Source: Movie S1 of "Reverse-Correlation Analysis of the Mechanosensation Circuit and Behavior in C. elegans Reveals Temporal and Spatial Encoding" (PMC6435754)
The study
The authors deliver pseudo-random on/off light (m-sequence, changing at 2 Hz) to parts of freely crawling worms expressing channelrhodopsin in gentle-touch (TRN) or harsh-touch (PVD) neurons, and relate stimulus to behaviour.

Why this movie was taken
It shows an example trial on the tracking platform, with light sent to the anterior or posterior segment. Which segment, strain and retinal feeding are not stated. Top left: near-infrared view of the worm, recentred by a motorised stage (tracking 13 frames per s), with a coloured body overlay not explained in the paper. Bottom left: X-Y position in pixels; the path's colour scale is unexplained. Right: discretized behaviours (dark blue pause, red reversal, light blue turn; grey unlabelled), velocity magnitude and angle, body length, head angle, angular velocity and acceleration against time, about 0-90 s. Full traces are present from the start; small circles mark the current time. Red dashed lines near 5 and 74 s are unlabelled, probably stimulus start and end. No spatial scale bar.

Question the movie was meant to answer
What can be measured from one worm's posture and movement during a stimulation trial?

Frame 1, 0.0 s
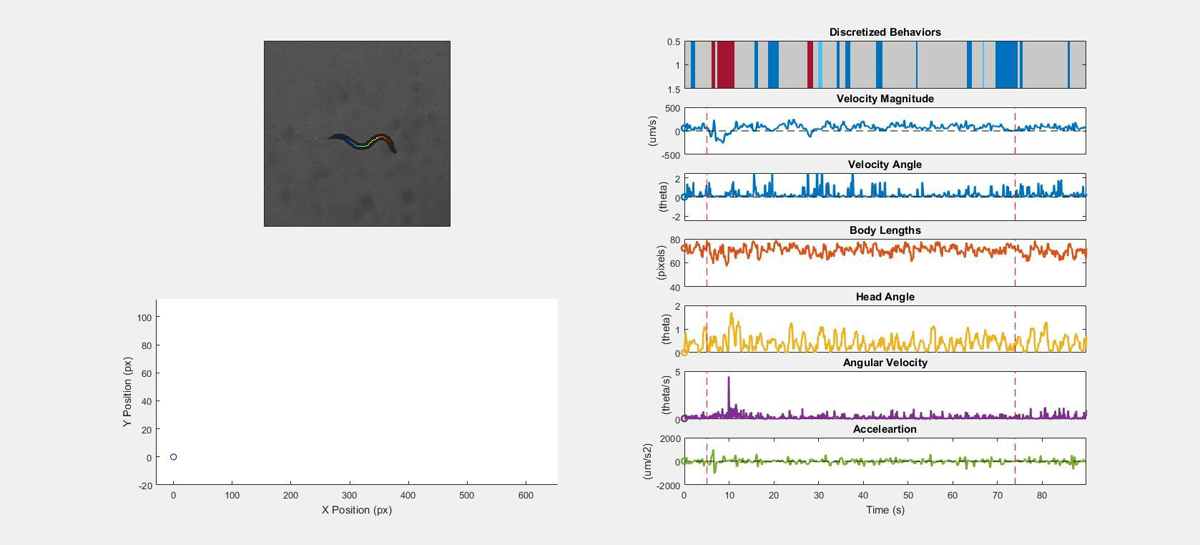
The worm is in its baseline crawling state, before the probable start of stimulation near 5 s. Its body holds about one and a half alternating bends, the posture of undulatory crawling, and the current-time markers sit at low speed with a nearly straight head. One end tapers finely and a faint track lies behind it, so this is probably the tail and the blunter opposite end the head.

In C. elegans generally, motor neurons of the ventral cord contract body-wall muscle on one side while relaxing the other. Bends passed from head to tail push the worm forward; reversing the wave drives it backward. Command interneurons bias this choice: AVB and PVC favour forward movement, AVA, AVD and AVE backward.

Touch neurons feed into these circuits. Anterior TRNs (ALM, AVM) typically trigger reversal and posterior PLMs forward acceleration, while PVD's branched dendrites report harsh touch along the body. Channelrhodopsin lets light depolarise these cells without mechanical force, so flickering light can reveal which input timing drives which behaviour. The strain and target here are unknown.

The pre-drawn traces already show a long reversal soon after 5 s, but a single trial cannot establish that light caused it.

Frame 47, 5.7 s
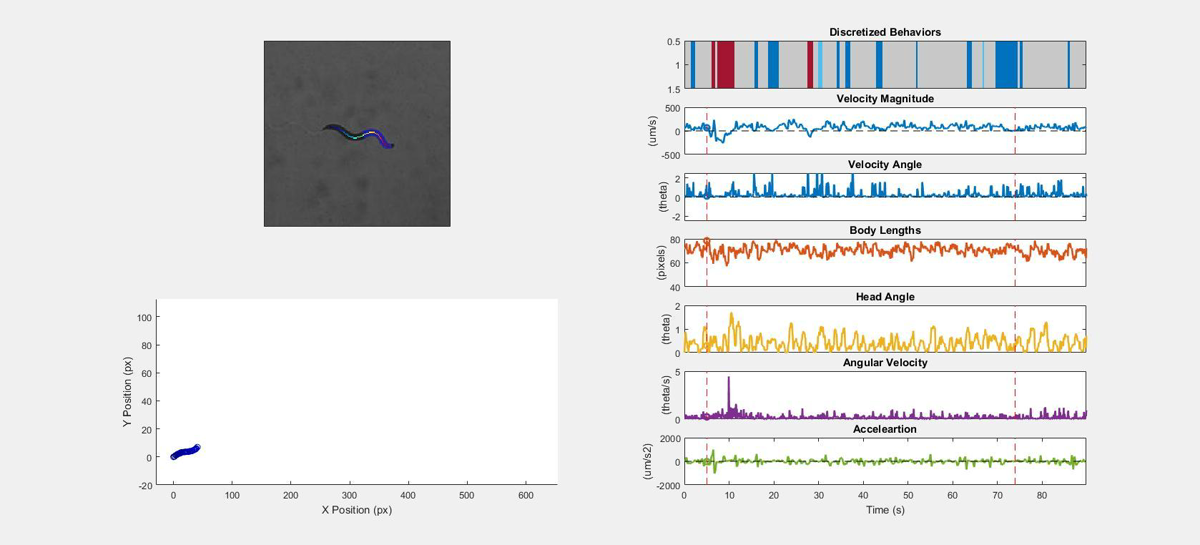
The worm is crawling forward, blunt end first, and now probably receives its first light on the front half of its body. A dorsoventral bend that began near the leading end has travelled back toward the tapered end while the path lengthened by about half a body length. This head-to-tail wave confirms the earlier head assignment and fits forward drive, probably from AVB and PVC onto B-type motor neurons. The brief pause scored near 2 s precedes the light, so it is spontaneous.

As the time markers reach the first dashed line, an overlay appears from mid-body almost to the nose, suggesting anterior illumination. In a TRN strain, this zone would contain ALM and AVM; in a PVD strain, anterior dendrites of cells whose bodies lie further back. Depolarising either could recruit AVA and AVD. Blue light can also provoke avoidance through LITE-1. Velocity is still positive: the worm has not yet reversed.

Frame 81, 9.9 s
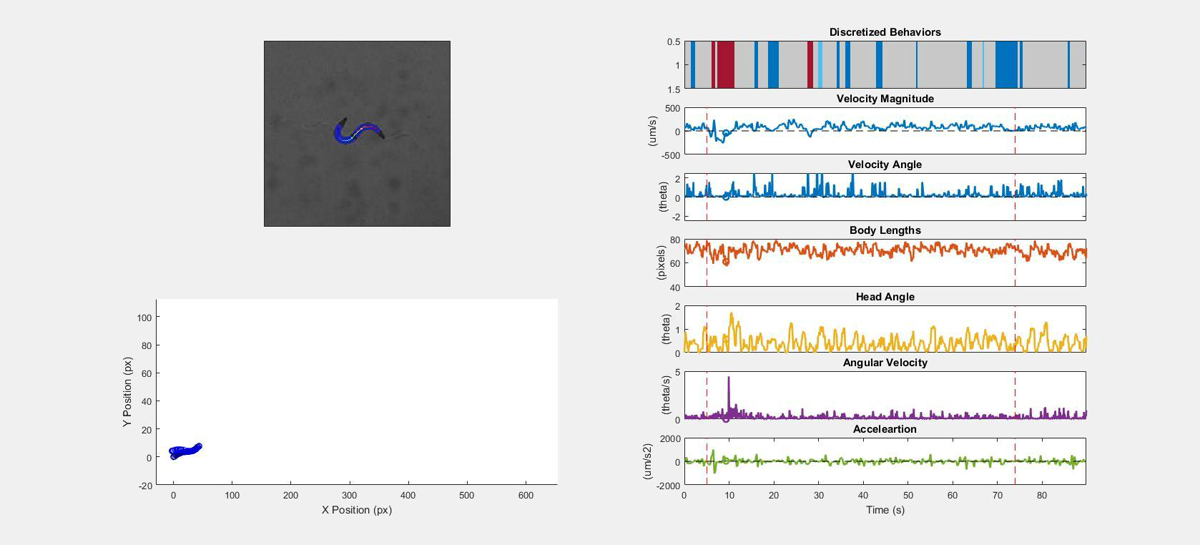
The worm has stopped, switched into reverse and is now backing tail first. Bends form deep at the tail and travel toward the head, opposite to the earlier wave, and the body retraces all of its forward path, leaving its own track ahead of the nose. The change is not a single clean flip: the wave first runs backward about half a second after the first front light, lurches forward by about 5% of body length, then reverses steadily, with velocity down to about −250 µm/s. The forward and backward circuits probably competed before AVA, AVD and AVE won, handing drive from B-type to A-type motor neurons.

The overlay shows that both halves are now lit in turn. The segments do not flicker independently: the rear pattern mostly reappears on the front about half a second later, so front and rear effects are hard to separate by eye. Front light comes before each step of the reversal, and in other work on touch neurons reversal depended mainly on anterior stimulation, even with the tail lit too [PMC8827482]. That short delay makes anterior touch neurons a plausible trigger, but PVD, LITE-1 or spontaneous switching could explain this one event.

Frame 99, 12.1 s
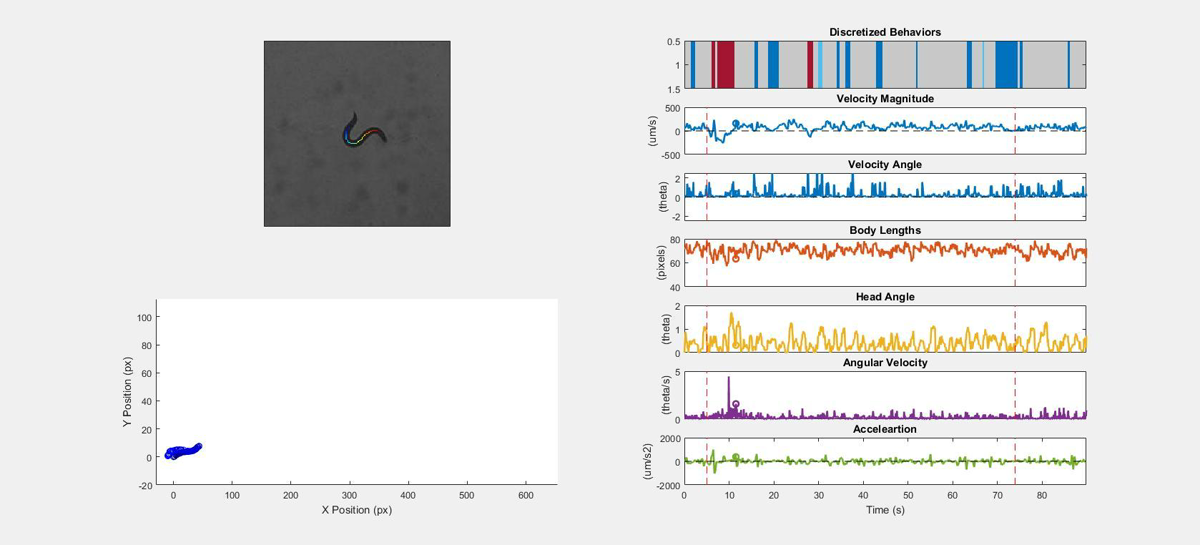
The worm has ended its reversal and switched back to forward crawling. The last reverse bend runs out through the head, which briefly straightens. The head then curls to the opposite side, a new bend forms just behind it, and velocity rises from negative to about +150 µm/s at the marker, near 11.5 s on the traces. Drive has probably returned from AVA and A-type to AVB and B-type motor neurons.

In C. elegans, long reversals often lead into an omega turn, which reorients the animal. Here the head angle peaks a little after 10 s, but the body never folds over and no turn is scored, so the worm heads off roughly the way it was going.

The overlay covers the front alone late in the reversal, the rear alone as backing comes to a stop, and both halves as the first forward bend forms. Rear light could have helped through PLM or PVD, but backing had already slowed before it came on, so the reversal may simply have run its course.

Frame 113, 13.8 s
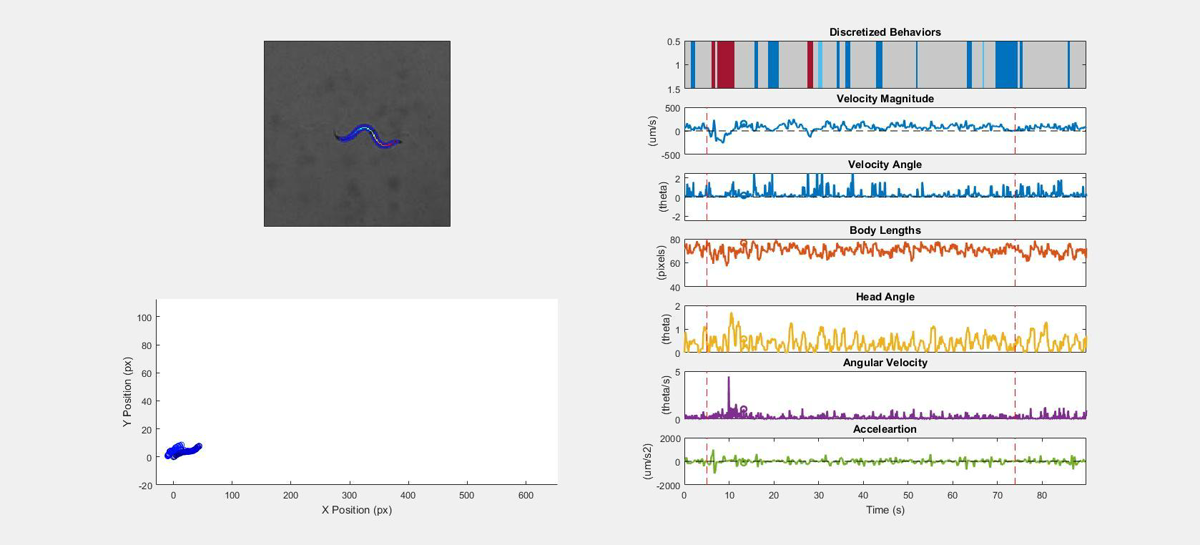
The worm keeps crawling forward, and a fresh head-to-tail wave replaces the posture left by its reversal. The deep bend in its rear body passes out through the tail, while the bend formed behind the head moves to mid-body. Meanwhile the head swings hard to one side and then recoils to the other, starting the next bend. This alternation probably reflects head motor circuits setting the rhythm, with B-type motor neurons passing it backward, partly by sensing the bend ahead. Measured body length rises from about 63 to 77 pixels, but the visible body lengthens by only about 3%, so this is mainly a midline-detection effect rather than growth or stretching.

The overlay goes from absent to whole body, front only, rear only and then front and rear together, yet velocity stays positive. Front light therefore does not trigger an immediate reversal each time. Recent reversal, habituation or competing rear input could each lower the chance of one, or the first reversal may have been unrelated to light.

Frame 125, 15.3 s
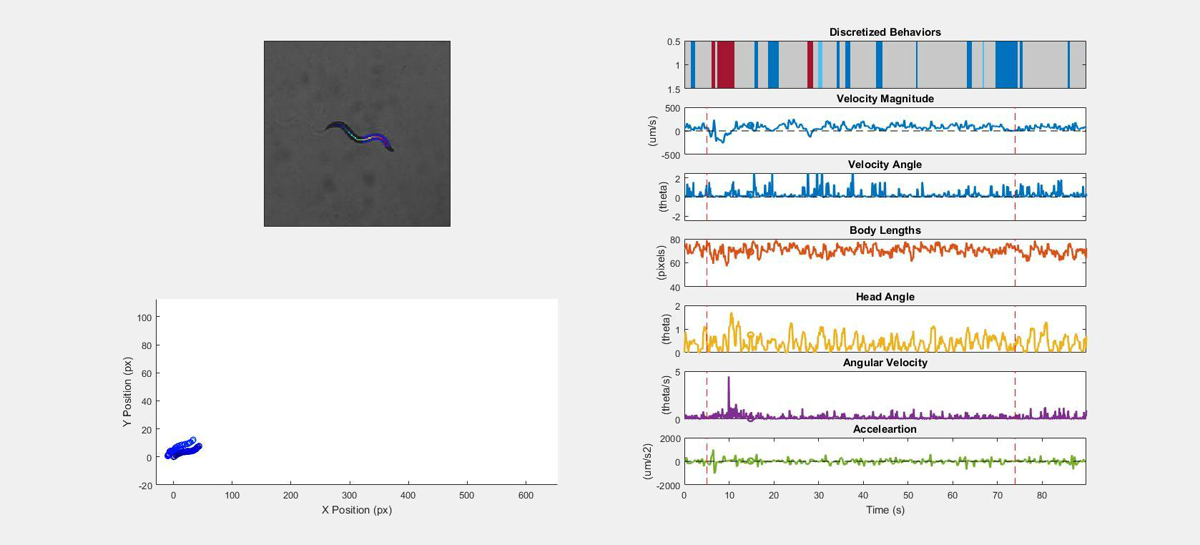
The worm keeps crawling forward on a course that now diverges slightly from its earlier outbound path, so the reversal has redirected it a little without a sharp turn. The existing bends move about a quarter of a body length toward the tail, while the path lengthens by a similar amount. That match suggests little slip: muscle pushes the bent body sideways against the surface, and the worm slides forward through nearly fixed bends. Behind the nose, the head swings across and starts the next bend, continuing the head-led rhythm.

The overlay goes from front and rear to front alone, rear alone and front alone again, yet velocity stays near +100 µm/s. If the light is driving sensory neurons, their input has not tipped the AVB–AVA balance; habituation or a refractory period remain guesses.

Measured length briefly dips to about 63 pixels without tighter curling, which again points to midline detection rather than a change in the body.

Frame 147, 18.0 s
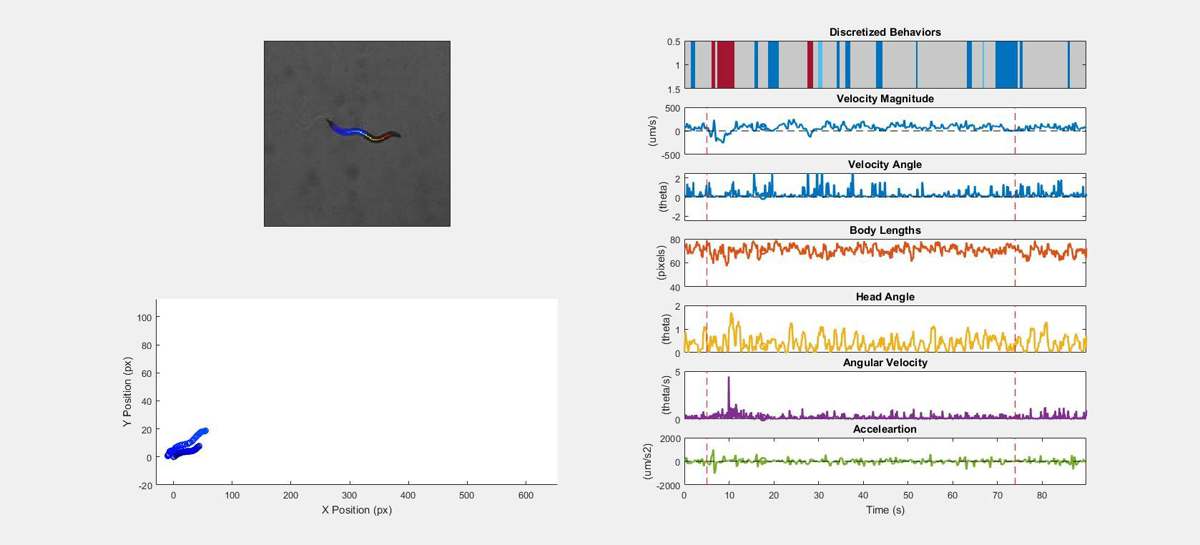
The worm hesitates for a fraction of a second and then resumes forward crawling without reversing. As the time markers cross the pause scored near 16 s, velocity falls to about zero and the path barely advances. The worm then speeds up to roughly +150 µm/s, and most of the interval's displacement follows. Its bends keep their order throughout: the head recoils across the midline, a new bend forms behind it, and the previous one slides to mid-body. Forward drive through AVB and B-type motor neurons therefore probably weakened briefly without handing over to AVA.

The overlay shows front light, then none as the worm slows, rear light around the stop, front light again as speed recovers, and finally none and then rear light. Rear light could have aided the restart through PLM or PVD, but the worm also paused spontaneously before stimulation, and the renewed front light did not stop it. Loosely coupled responses like these are why many trials must be averaged. The recoiling head also steers the path onto a shallower course.

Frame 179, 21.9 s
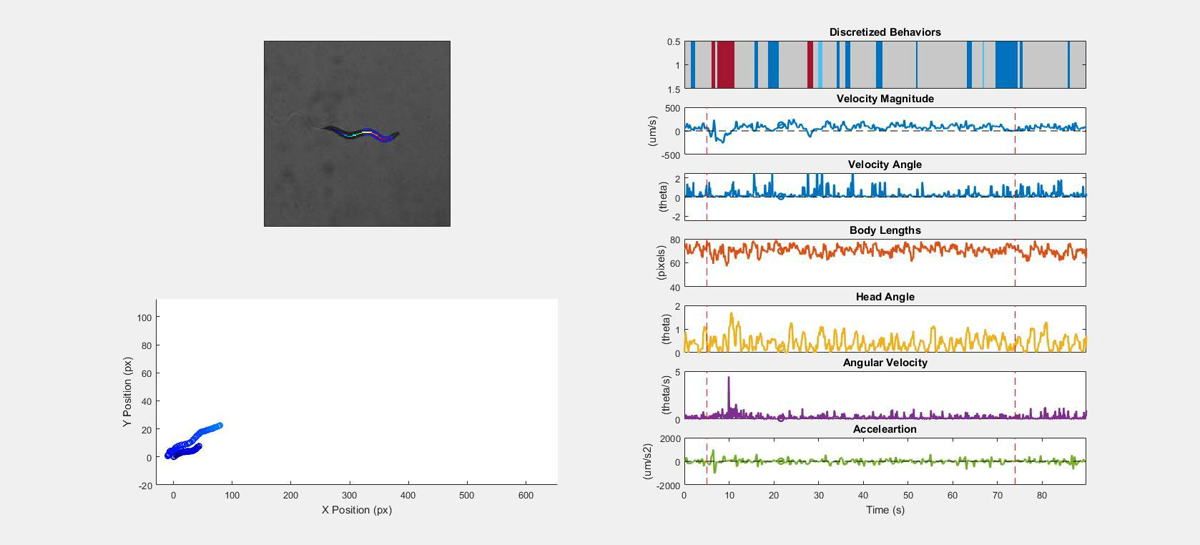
The worm slows into a longer pause, scored from about 19 to 21 s, and then speeds up forward without reversing. At its slowest the pause is nearly a full arrest of the body: for a little over a second the bends behind the neck hold their shape and the path hardly moves, while the head alone swings from one side to the other. The body wave then restarts, and the bend formed behind the head moves to about mid-body. Head motor circuits therefore seem to keep cycling while B-type drive to the rest of the body lapses, with no handover to AVA. By the end, velocity is back above +100 µm/s and a new bend is deepening behind the raised head.

The overlay runs from rear to front and rear together, front, none, rear and front again. Slowing sets in around the joint light, which might have supplied opposing inputs, but the deepest part of the pause falls in the dark. Velocity has begun to recover by the time rear light returns, so that light did not start the recovery. Spontaneous slowing remains equally plausible.

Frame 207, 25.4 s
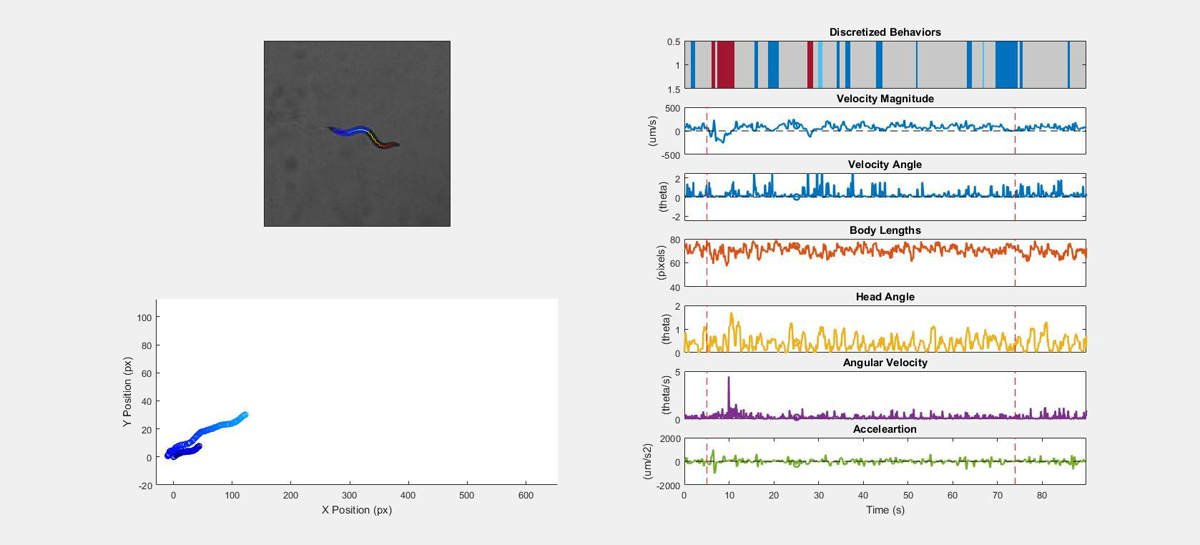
The worm sustains forward crawling and steers with one deep head bend, without pausing or reversing. Its head recoils, nearly straightens, then swings sharply to the opposite side, raising head angle to about 1.3 near 24 s. As the nose swings back, that bend deepens behind the head and the older bend ahead of it in the wave moves to mid-body. Asymmetric head and neck muscle contraction probably set this direction, and B-type motor neurons then carried the bend backward. The rest of the body follows, so the path turns gradually onto a steeper course; this is steering within forward crawling, not an omega turn.

The overlay goes from front to rear, to front and rear together for more than a second, then front, none and finally rear. Velocity climbs to about +200 µm/s during the joint light and peaks near +250 µm/s just after it ends. This weakens my suggestion that joint input slowed the worm at 19 s: any such effect must depend on circuit state or recent light history.

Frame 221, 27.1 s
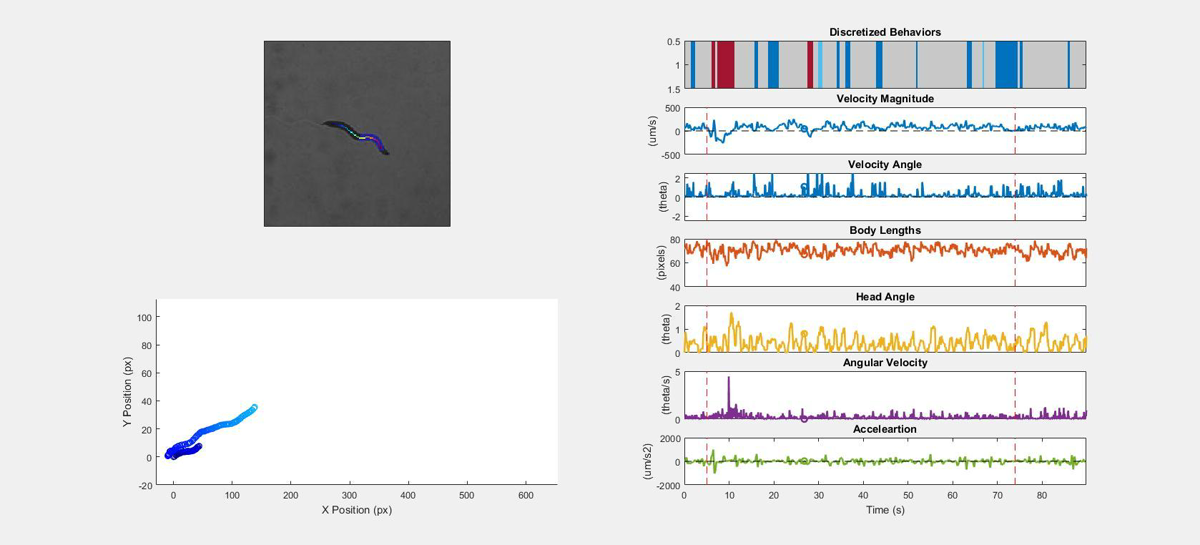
The worm is still crawling forward but probably losing drive, about a second before the next scored reversal (about 27.5-29 s). Its head swings across the midline and bends strongly to the opposite side, then begins to ease as that bend passes behind it. The older bend slides to mid-body, so the head-to-tail wave is intact. The path advances about a quarter of a body length and steepens slightly toward the side of the head swing. Velocity, however, is falling toward zero at the markers, which fits weakening AVB and B-type motor drive before any visible handover to AVA.

The overlay alternates between rear and front, ending on the front. If this light excites anterior TRNs or PVD dendrites, repeated front input could be building toward reversal. Earlier front light left forward crawling intact, though, so timing relative to the head swing, rear light or spontaneous switching could matter as much. No backing is visible yet.

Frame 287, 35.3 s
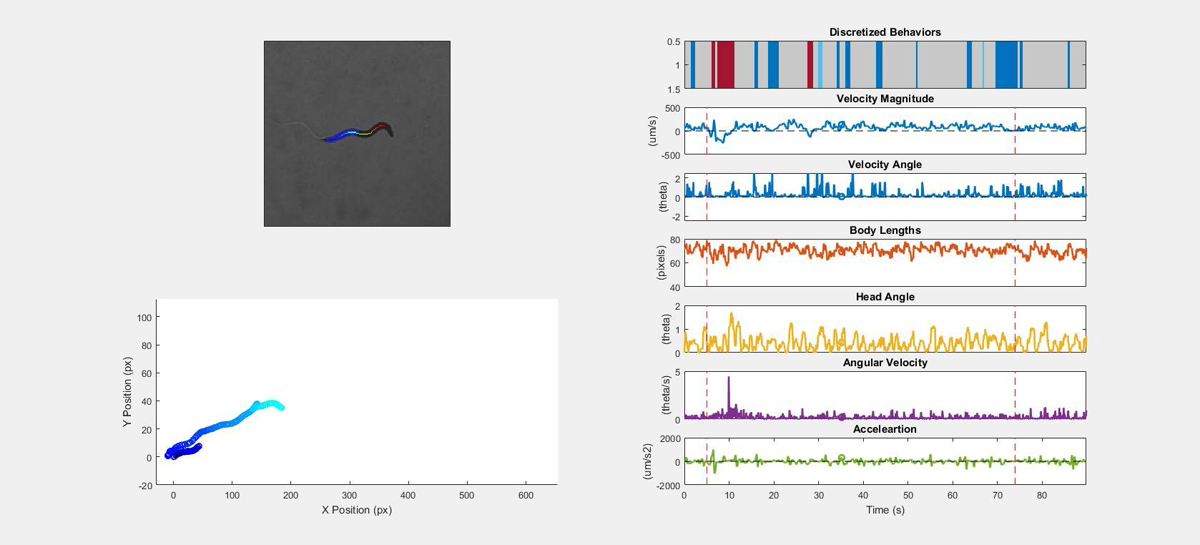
The worm makes a brief reversal, then turns and resumes forward crawling on a new heading. Velocity dips to about −100 µm/s at the marker in the 28.5 s sample, and the path doubles back by only about a seventh of a body length, so AVA and A-type drive probably prevailed just briefly. As backing ends, the head swings to the opposite side, and the bend behind it deepens around the turn scored near 30-31 s. That bend then sweeps into the rear body as the worm accelerates to about +200 µm/s, consistent with restored B-type drive. Averaged over whole undulations, path and body axis have rotated by roughly 23°, without an omega fold. Asymmetric head and neck contraction, probably involving neurons such as SMD and RIV, could set the new course. A brief slowdown near 34 s leaves the forward wave intact.

Front light ends just as the worm starts to back, and most of the backing takes place in the dark. Rear, joint and front light follow as it slows and stops, and the turn itself deepens in the dark. The reversal could be a delayed response to the earlier front light or to its removal, or spontaneous; front light also accompanies later forward crawling.

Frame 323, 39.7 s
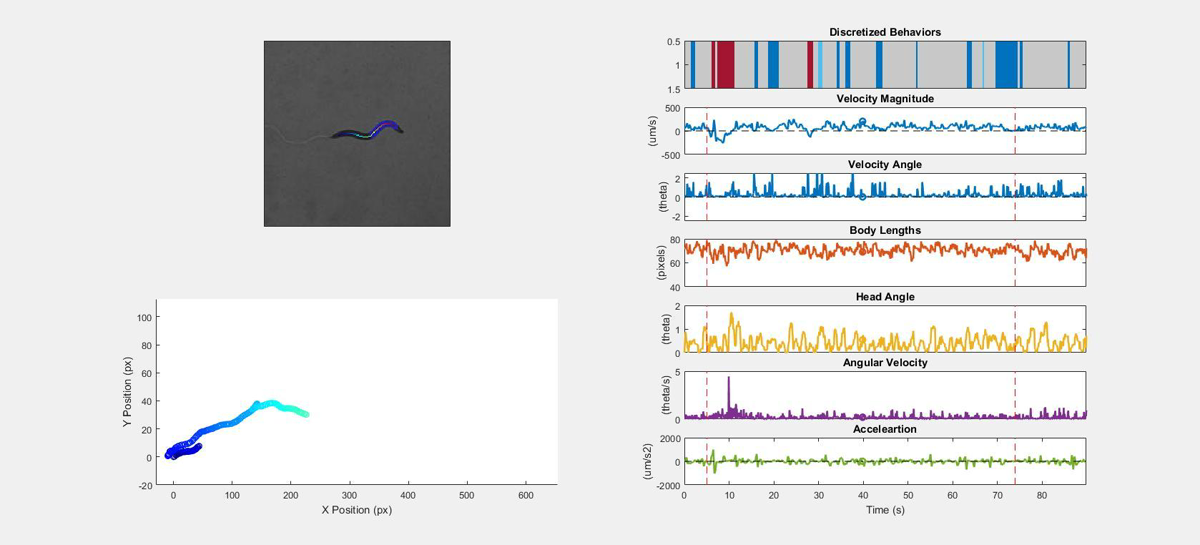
The worm slows through another brief pause, scored around 36-37 s, then accelerates forward without a visible reversal. The undulation nearly completes one cycle: the bend behind the head travels to mid-body and on into the rear, the head swings to the opposite side, and it then curls back to form a matching new bend. The path advances by just over half a body length and holds the new heading, so the reorientation after the last reversal persists. Velocity reaches about +200 µm/s by the end. This again fits a transient dip in AVB and B-type drive, with phase order along the body preserved. A velocity-angle spike near 37-38 s has no matching body turn and probably reflects an ill-defined direction at very low speed.

Front and rear light together comes on as the slowdown begins and stays on for more than two and a half seconds, through the pause and into the recovery. Joint light could therefore have contributed to the slowing, but the worm picks up speed again while it is still on. The fastest moment has front light alone, so neither pattern has a fixed effect here.

